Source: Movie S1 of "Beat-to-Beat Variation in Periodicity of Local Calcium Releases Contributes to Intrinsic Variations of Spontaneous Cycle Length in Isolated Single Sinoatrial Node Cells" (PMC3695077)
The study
The authors isolate single, spontaneously beating, spindle-shaped sinoatrial node cells (primary pacemaker cells of the heart) from adult male New Zealand White rabbits. They image calcium over the whole cell with a fast 2D camera, and in some cells also record membrane potential, to study calcium signals and the timing of beats.

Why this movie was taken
It is a representative original recording of one cell under basal conditions, with no drug and no stimulation described. The cell is loaded with the calcium indicator Fluo-4 (shown in grey, brighter when calcium rises) and kept at 35°C. Single panel, widefield fluorescence, x63 oil lens, about 100 frames per second, 5.75 s in total, played 3 times slower than real time. The original image is 128 × 52 µm and fills the frame width between black bands. No clock, scale bar or labels are printed; the other bright objects in the field are not identified. The file has fewer distinct frames (about 259) than the 575 recorded.

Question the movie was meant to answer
How does the calcium signal behave in space and time across a single pacemaker cell?

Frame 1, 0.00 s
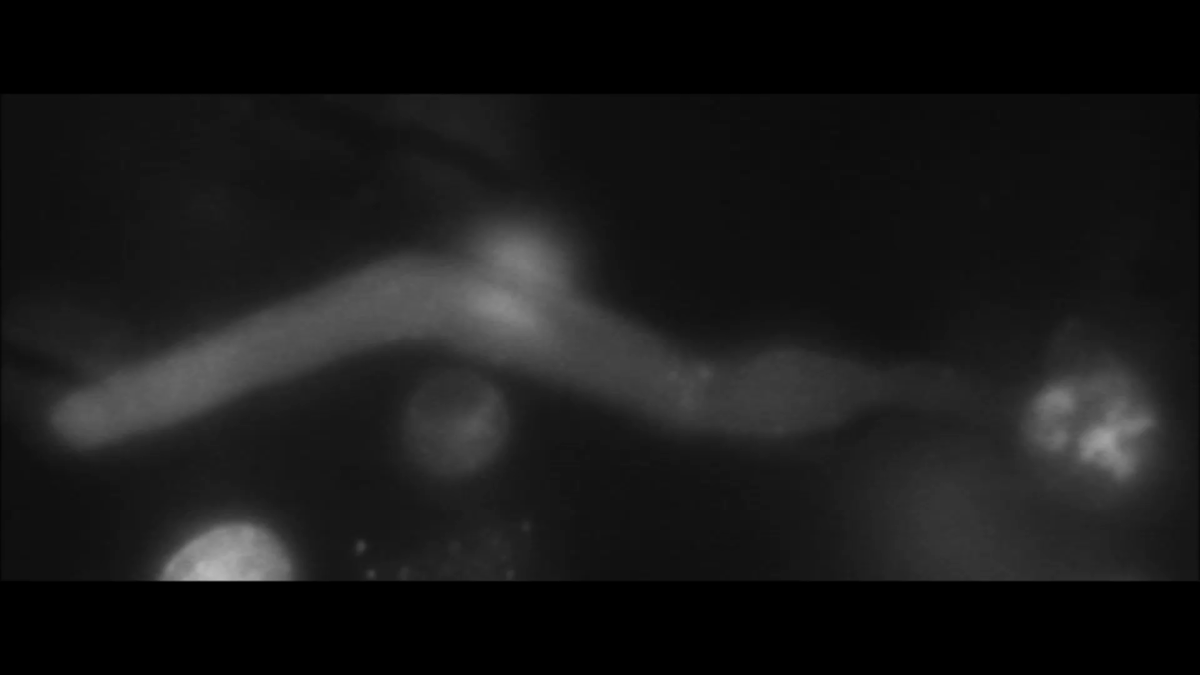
This is a single sinoatrial node cell, a primary pacemaker of the heart, about 100 µm long and under 10 µm wide through most of its bent, tapering body. Such cells fire without a nerve or stimulus. In other work, after each action potential, inward currents including the funny current depolarise the membrane. Meanwhile, the sarcoplasmic reticulum, refilled by the SERCA pump, releases small local calcium signals through ryanodine receptors. The sodium-calcium exchanger removes that calcium and carries inward current in doing so, which helps bring the membrane to threshold. L-type channels then open and trigger release throughout the cell, the calcium transient. Fluo-4 reports this calcium, so the recording can show where and when release occurs between beats, and how uniform it is from beat to beat.

Here Fluo-4 is fairly even along the cell, with no sharp release site or wavefront, so the cell is probably between transients or late in one's decay; a single frame cannot decide. The brighter oval mid-cell could be the nucleus, where Fluo-4 often looks brighter, or out-of-focus light from the blurred body that overlaps it there; I call it the presumed nucleus without being sure. The dimmer tapered end may be thinner or less in focus rather than lower in calcium.

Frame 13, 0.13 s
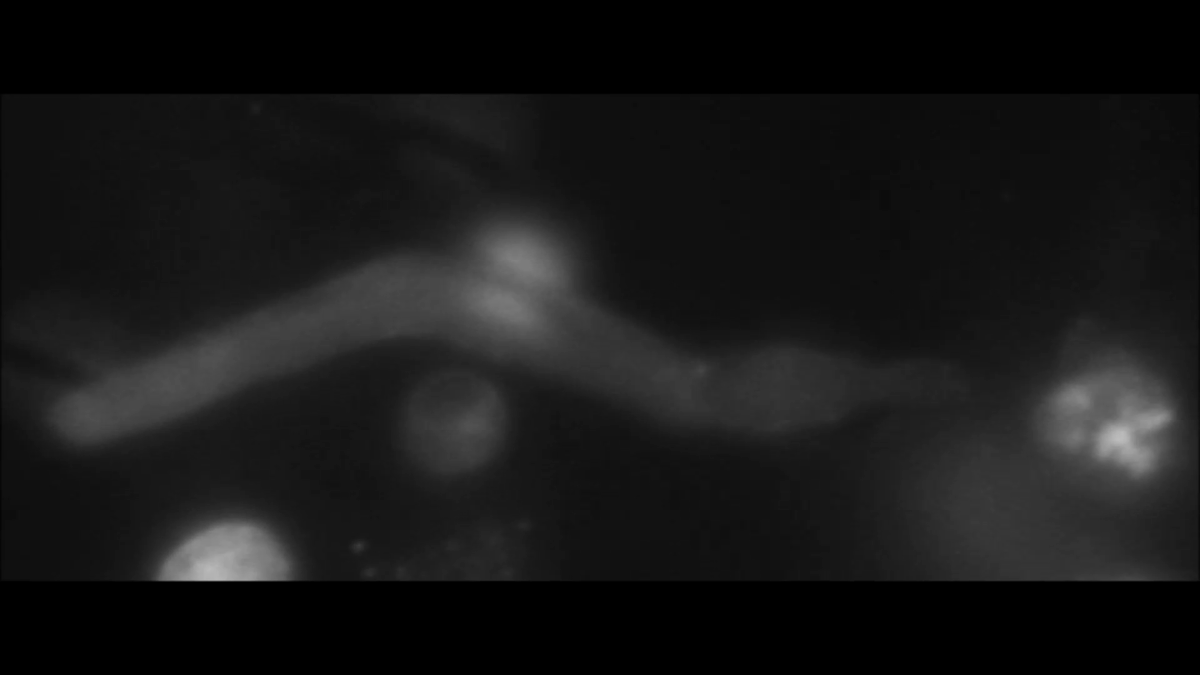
The pacemaker cell is clearing calcium from its cytosol, so the first frame most likely fell in the decay of a transient rather than in a quiet gap between beats. Fluo-4 dims steadily along the whole body with no travelling edge, while the bright neighbouring cell bodies barely change, which argues against bleaching or a lamp drift. In sinoatrial cells, this decay comes mainly from SERCA pumping calcium back into the sarcoplasmic reticulum and the sodium-calcium exchanger expelling it; the movie cannot separate the two.

The presumed nucleus fades less than the cytosol and now stands out more. Nuclear calcium often falls later than cytosolic calcium in heart cells, though light from the overlapping blurred body could contribute. The tiny bright specks near the narrowing flicker in place without spreading, so they are not clear local releases. The clumped body beyond the tapered tip shifts unsteadily, ending slightly farther away; relaxation of the cell might move it if they are attached, but drift is equally possible.

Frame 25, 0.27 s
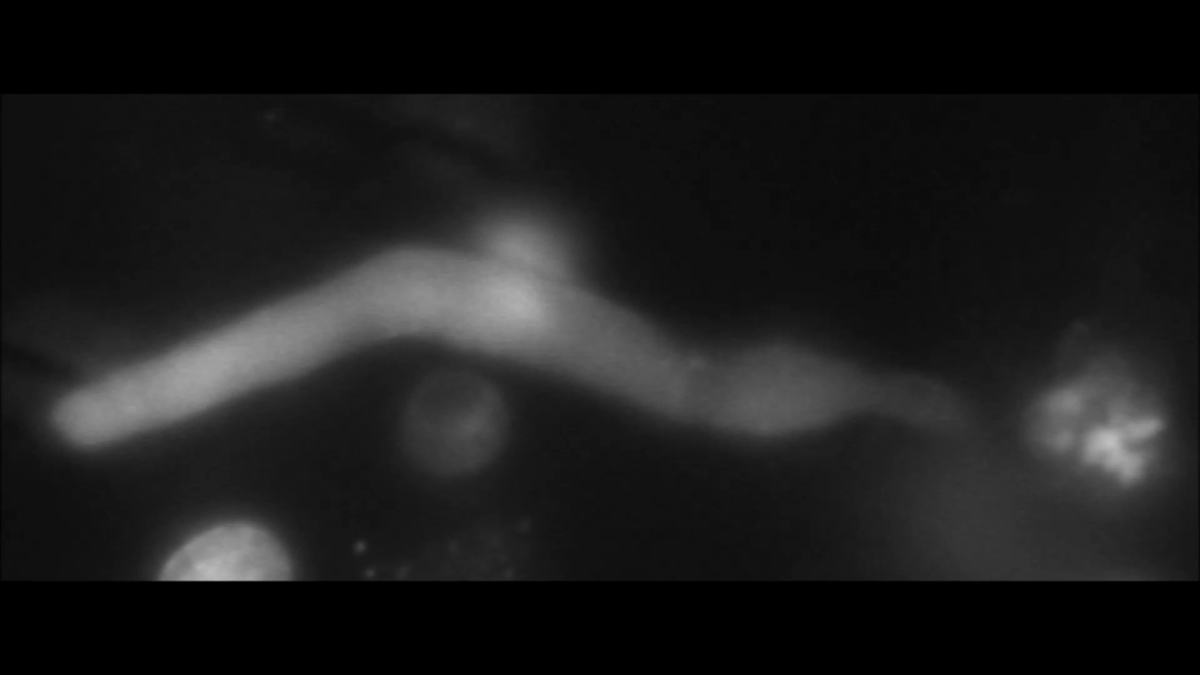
The pacemaker cell finishes clearing calcium and fires its next transient, but release starts locally. Fluo-4 reaches its low near 0.19 s, then brightens at the narrowing by 0.20 s and through the neighbouring swelling by 0.22 s. Most of the long arm beyond the bend is still dim then, apart from a small patch just before the bend. By 0.25 s most of the body rises in patches, including a spot on the inner bend, and by 0.27 s these merge into a bright, nearly even signal that includes the tapered end.

An action potential should cross such a cell within about a millisecond, so the head start of roughly 40 ms suggests spontaneous ryanodine-receptor release, probably feeding inward sodium-calcium exchange current before L-type channels recruit the rest. Without voltage, early uneven triggered release remains possible. The patches suggest release units recruited at slightly different times.

The clumped body is already moving toward the cell from about 0.21 s, before the whole-cell rise, so contraction of this cell is unlikely to have started that movement; drift or fluid motion would fit.

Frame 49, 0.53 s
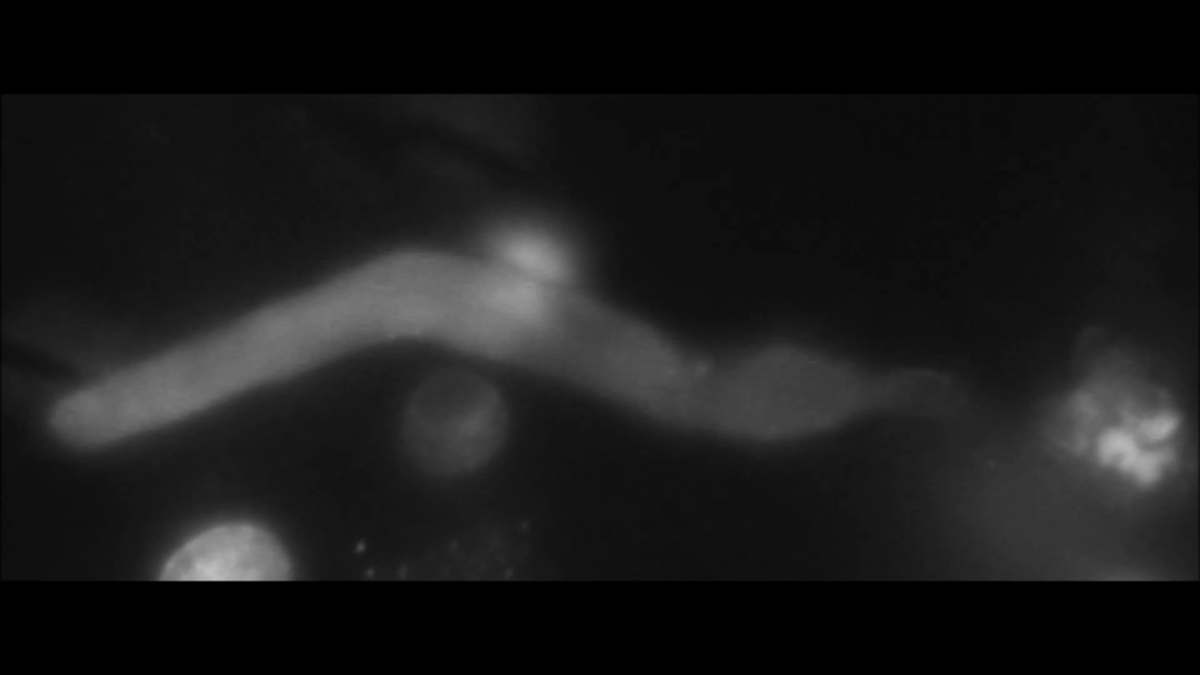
The pacemaker cell completes one beat's calcium clearance, makes a local release out of turn, and starts the next beat. Fluo-4 falls steeply by 0.31 s, then slowly to a low near 0.45-0.49 s, as expected if pumping and exchange slow when cytosolic calcium gets low. During this slow phase, at 0.40-0.43 s, the narrowing and the near part of the swelling brighten over about 8-10 µm and fade again by 0.45 s while the rest of the cell keeps falling. This is most simply a spontaneous ryanodine-receptor release that failed to spread; the membrane was probably still too far from threshold, or neighbouring release units still recovering.

By 0.50 s a patch of about 12 µm brightens in the inner arm, before the bend, and by 0.53 s the arm and bend are strongly lit, with the swelling dimmer. So this beat also begins locally, at a different site from the last, and the whole-cell rise comes about 0.28 s after the previous one, plausible for a rabbit sinoatrial cell at 35°C. The presumed nucleus stands out through the decay and blends in as cytosolic calcium climbs.

The clumped body swings toward the cell until about 0.36 s and away by 0.49 s together with the haze beside it, so delayed contraction of an attached cell and movement of the fluid are both possible.

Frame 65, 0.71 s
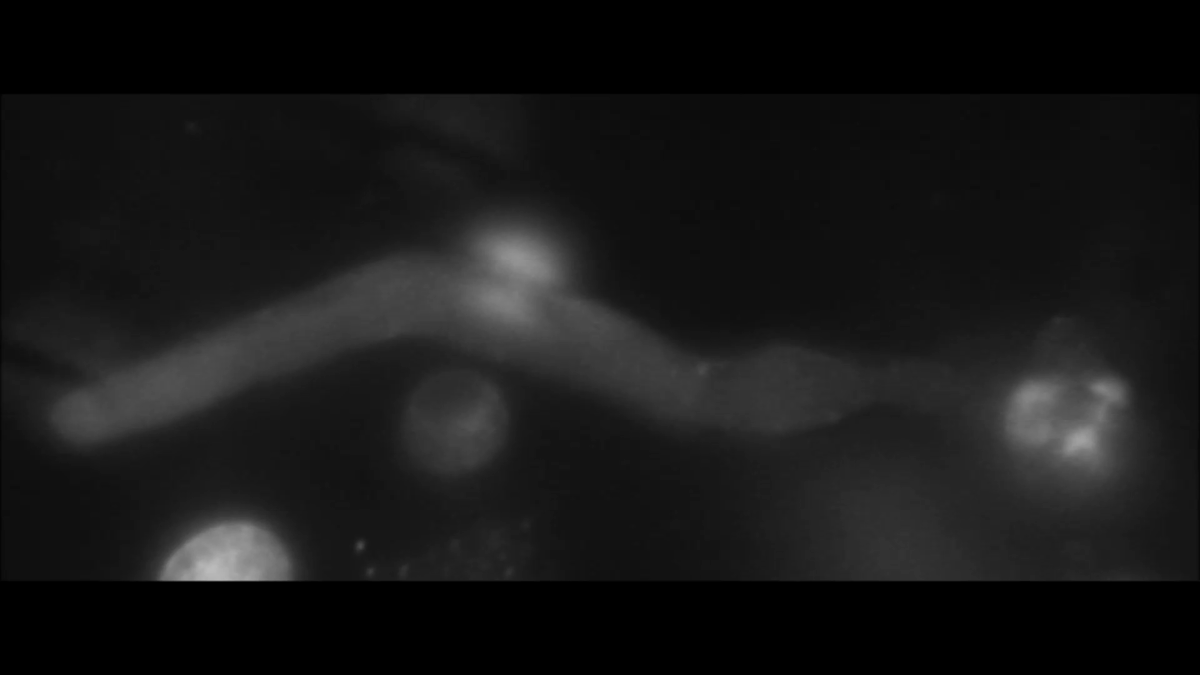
The pacemaker cell completes this beat's transient, but not in step along its length. The long arm is already near its peak at 0.53 s and holds a bright patch at 0.57 s, while the swelling and tapered end brighten less, and later. The swelling led the previous upstroke and its near part released again on its own at 0.40-0.43 s, only about 0.1 s before this beat. Its release units may therefore still have been recovering, or its store less refilled, when the rest fired; store calcium cannot be seen here. Fluo-4 then falls quickly by 0.62 s and slowly to a low by 0.66-0.71 s, and the presumed nucleus stands out again.

The blurred body beside the cell shifts about a micrometre toward the long arm as calcium falls and stays there at the low, when contraction should be over. It moves in the same direction and at the same time as the clumped body, which comes several micrometres toward the cell by 0.71 s. Shared movement of loosely held bodies in the fluid is therefore a better reading than a pull from this cell.

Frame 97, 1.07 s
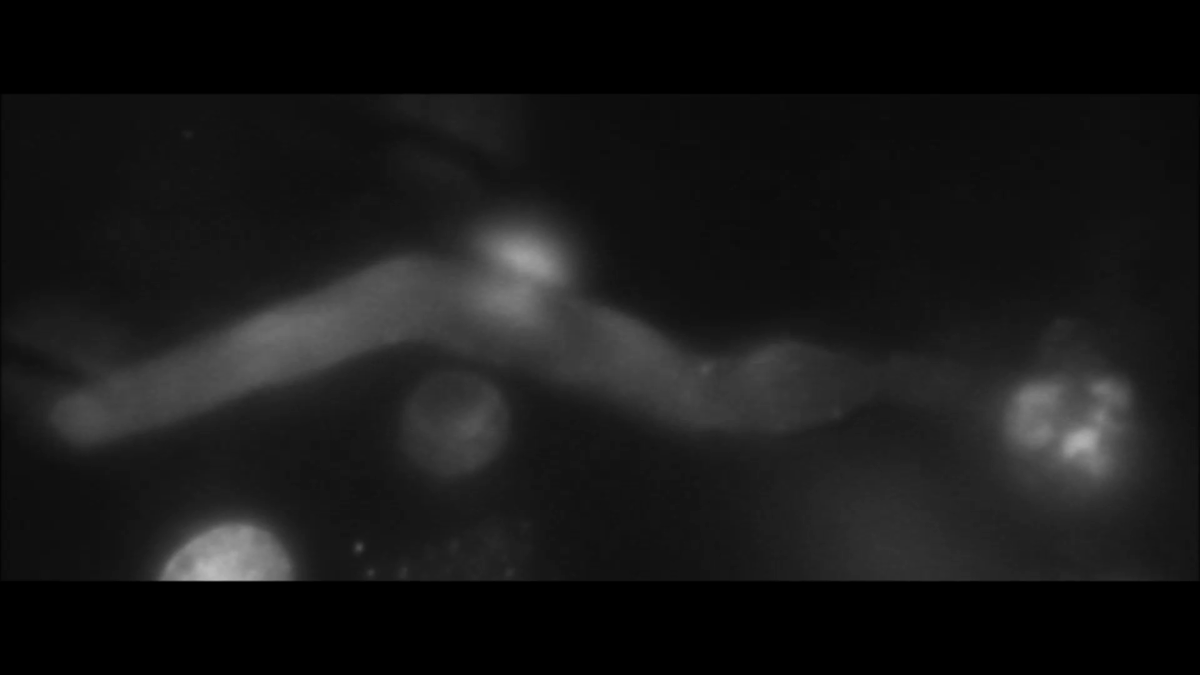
The pacemaker cell fires another transient and begins the next, each from a small site that spreads. From about 0.71 s a patch brightens beyond the presumed nucleus; by 0.75 s it covers some 20 µm, its edge toward the narrowing advancing at roughly 0.3 mm/s, which fits a calcium wave. The inner arm joins near 0.76 s and by 0.80 s Fluo-4 is high in the arm, the swelling and the tapered end. The swelling that lagged last time has rejoined, consistent with recovered release units or a refilled store.

Fluo-4 then falls quickly before slowing to a low near 1.00 s. The next release appears first at the narrowing, at 1.01 s, then independently in the arm before the bend by 1.04 s. By 1.07 s the arm patch spans about 19 µm and the other patch has spread back toward the presumed nucleus, while the bend between them stays low. An action potential should not leave that gap for 40-50 ms, so spontaneous release is the likelier reading.

The clumped body is farthest near 0.87-0.90 s, after calcium peaks, whereas after the first transient it was nearest. It therefore keeps its own time, not this cell's. The tapered end stays distinct while calcium falls, probably partly from refocusing.

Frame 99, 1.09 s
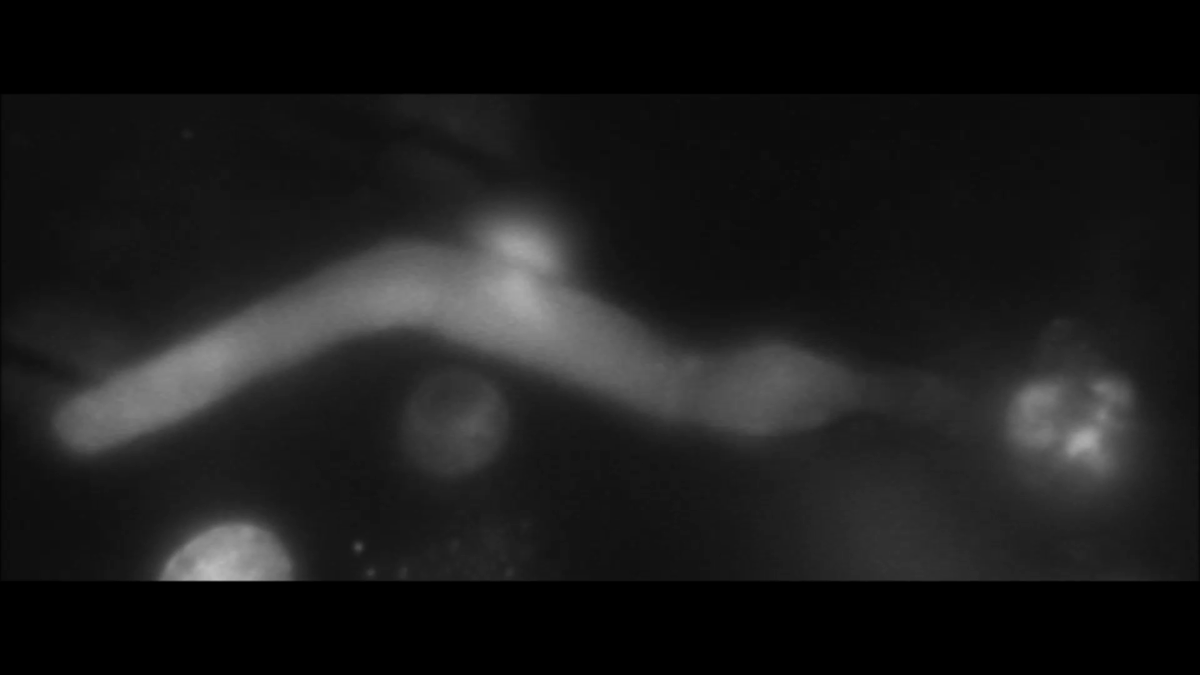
The pacemaker cell moves from patchy early release to a whole-cell transient. At 1.08 s Fluo-4 is highest in two separate stretches, mid-way along the long arm and between the presumed nucleus and the narrowing, while the bend between them and the arm's tip lag. By 1.09 s nearly the whole body is bright, with the swelling still somewhat behind.

The early patches had been spreading at roughly 0.2-0.3 mm/s, only two or three micrometres per frame, so waves could hardly fill some 17 µm to the tip in about 11 ms. An action potential opening L-type channels along the membrane is far more likely. Because the patches had been growing for 40-70 ms before it, spontaneous release leading the action potential fits best, although without voltage I cannot prove it. This beat came about 0.32 s after the last, the longest interval so far, and its rise is larger than in the two beats before, as a fuller store or better recovered receptors would give.

The swelling and the narrowing draw in toward the bend by about 2 µm and the bend bows outward, while neighbouring bodies stay still. This is probably contraction, starting with the calcium rise.

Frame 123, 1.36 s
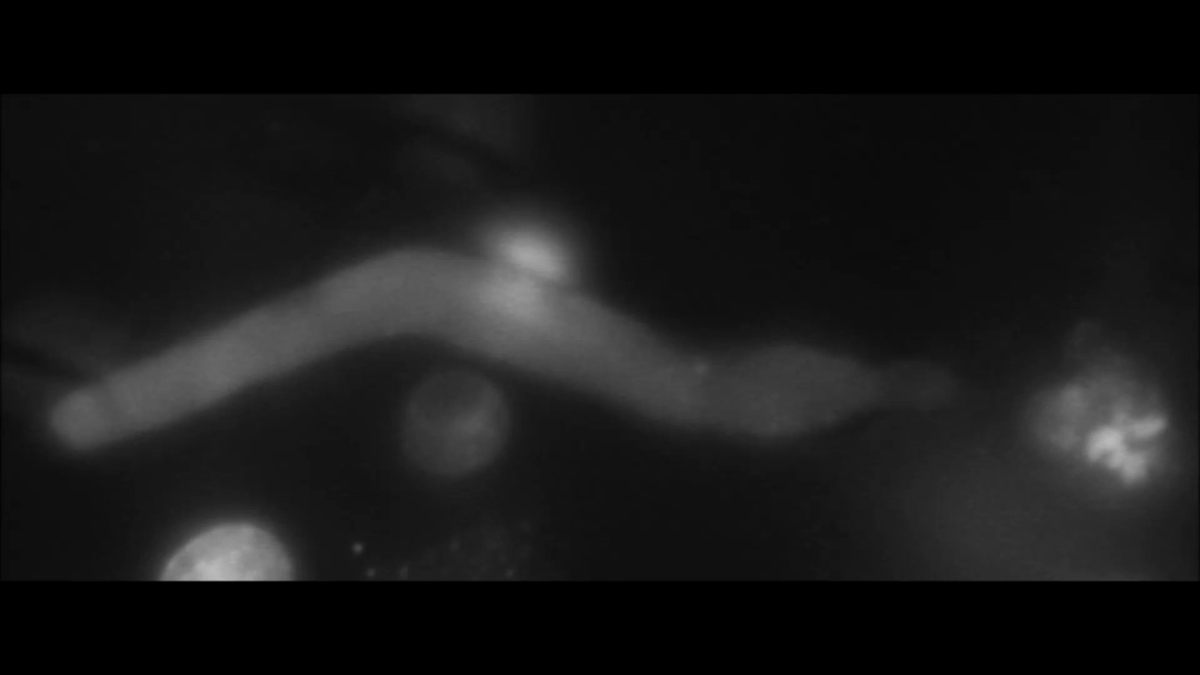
The pacemaker cell clears one transient and recruits release for the next, again from only part of its length. Fluo-4 falls steeply by 1.18 s and is lowest near 1.27 s, but not evenly: at 1.14 s the outer arm and the swelling stay brighter than the early-firing mid-arm. Both joined late, so their late fall fits.

At 1.28 s, about 0.27 s after the previous local onset, a patch appears at the narrowing and the near part of the swelling. It then spreads toward the presumed nucleus, covering about 17 µm in 65 ms, or roughly 0.25 mm/s, while its edge in the swelling stays put. That fits a calcium wave moving one way, perhaps because units deeper in the swelling were still refractory. The inner arm and bend brighten separately from about 1.30 s, and most of the arm has joined by 1.36 s, with the far part of the swelling weakest. The narrowing has now led two beats in a row, so the arm is not the only early site. With release so drawn out, the overall rise is slow and small.

The clumped body retreats until about 1.27 s, then returns. Its farthest positions come roughly 0.38 s apart, slower than this cell's beat, and a haze shifts with it, so a separate movement, of another cell or of the fluid, is the likelier driver.

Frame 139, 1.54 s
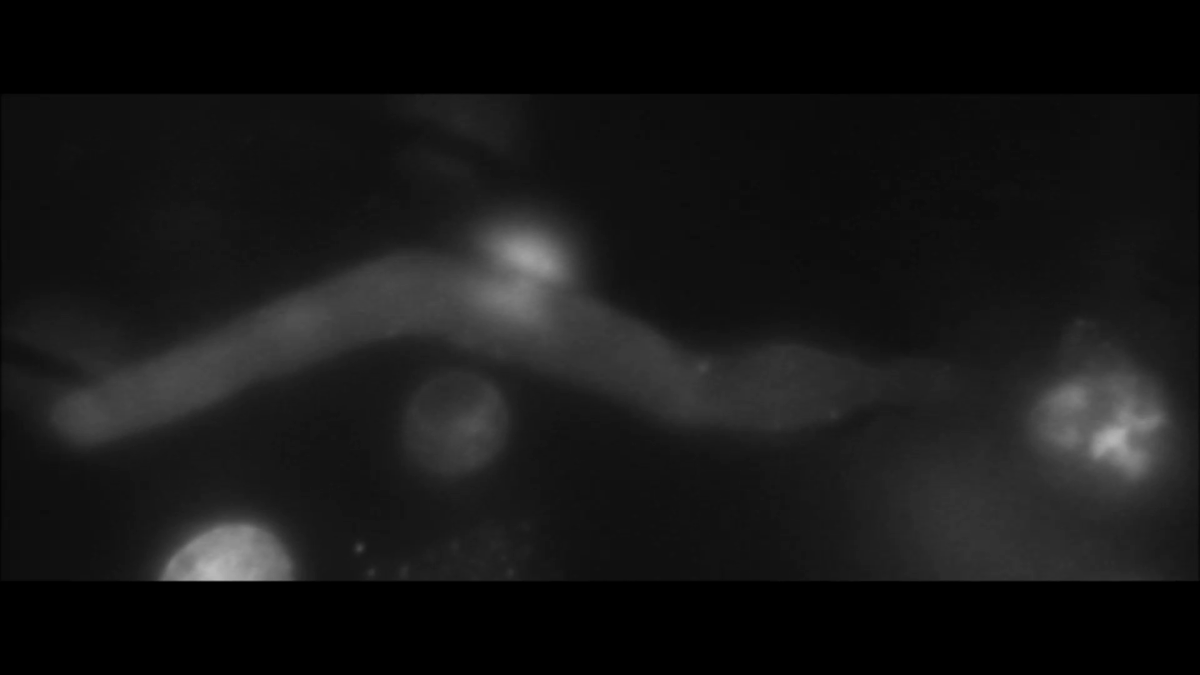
The pacemaker cell clears calcium from this beat, then a local release begins while the rest of the cell is still near its low. The cell does not empty in step: by 1.39 s Fluo-4 is already falling around the bend and beyond the presumed nucleus, where release began, while the outer arm, which joined later, stays bright. The swelling brightens little, so it contributes weakly again, as it did two beats earlier. In both beats its near part had released ahead of the rest, which may have left it refractory or partly emptied. Most of the body reaches its low near 1.50-1.53 s.

By 1.54 s a patch several micrometres long brightens in the arm before the bend, about 0.26 s after the previous beat's first release, near the narrowing. It is surrounded by quiet cytoplasm, so it looks like a spontaneous ryanodine-receptor release late in diastole. If so, sodium-calcium exchange would turn it into inward current, but an action potential just starting remains possible without voltage.

The clumped body approaches until about 1.45 s, then retreats, still out of step with this cell.

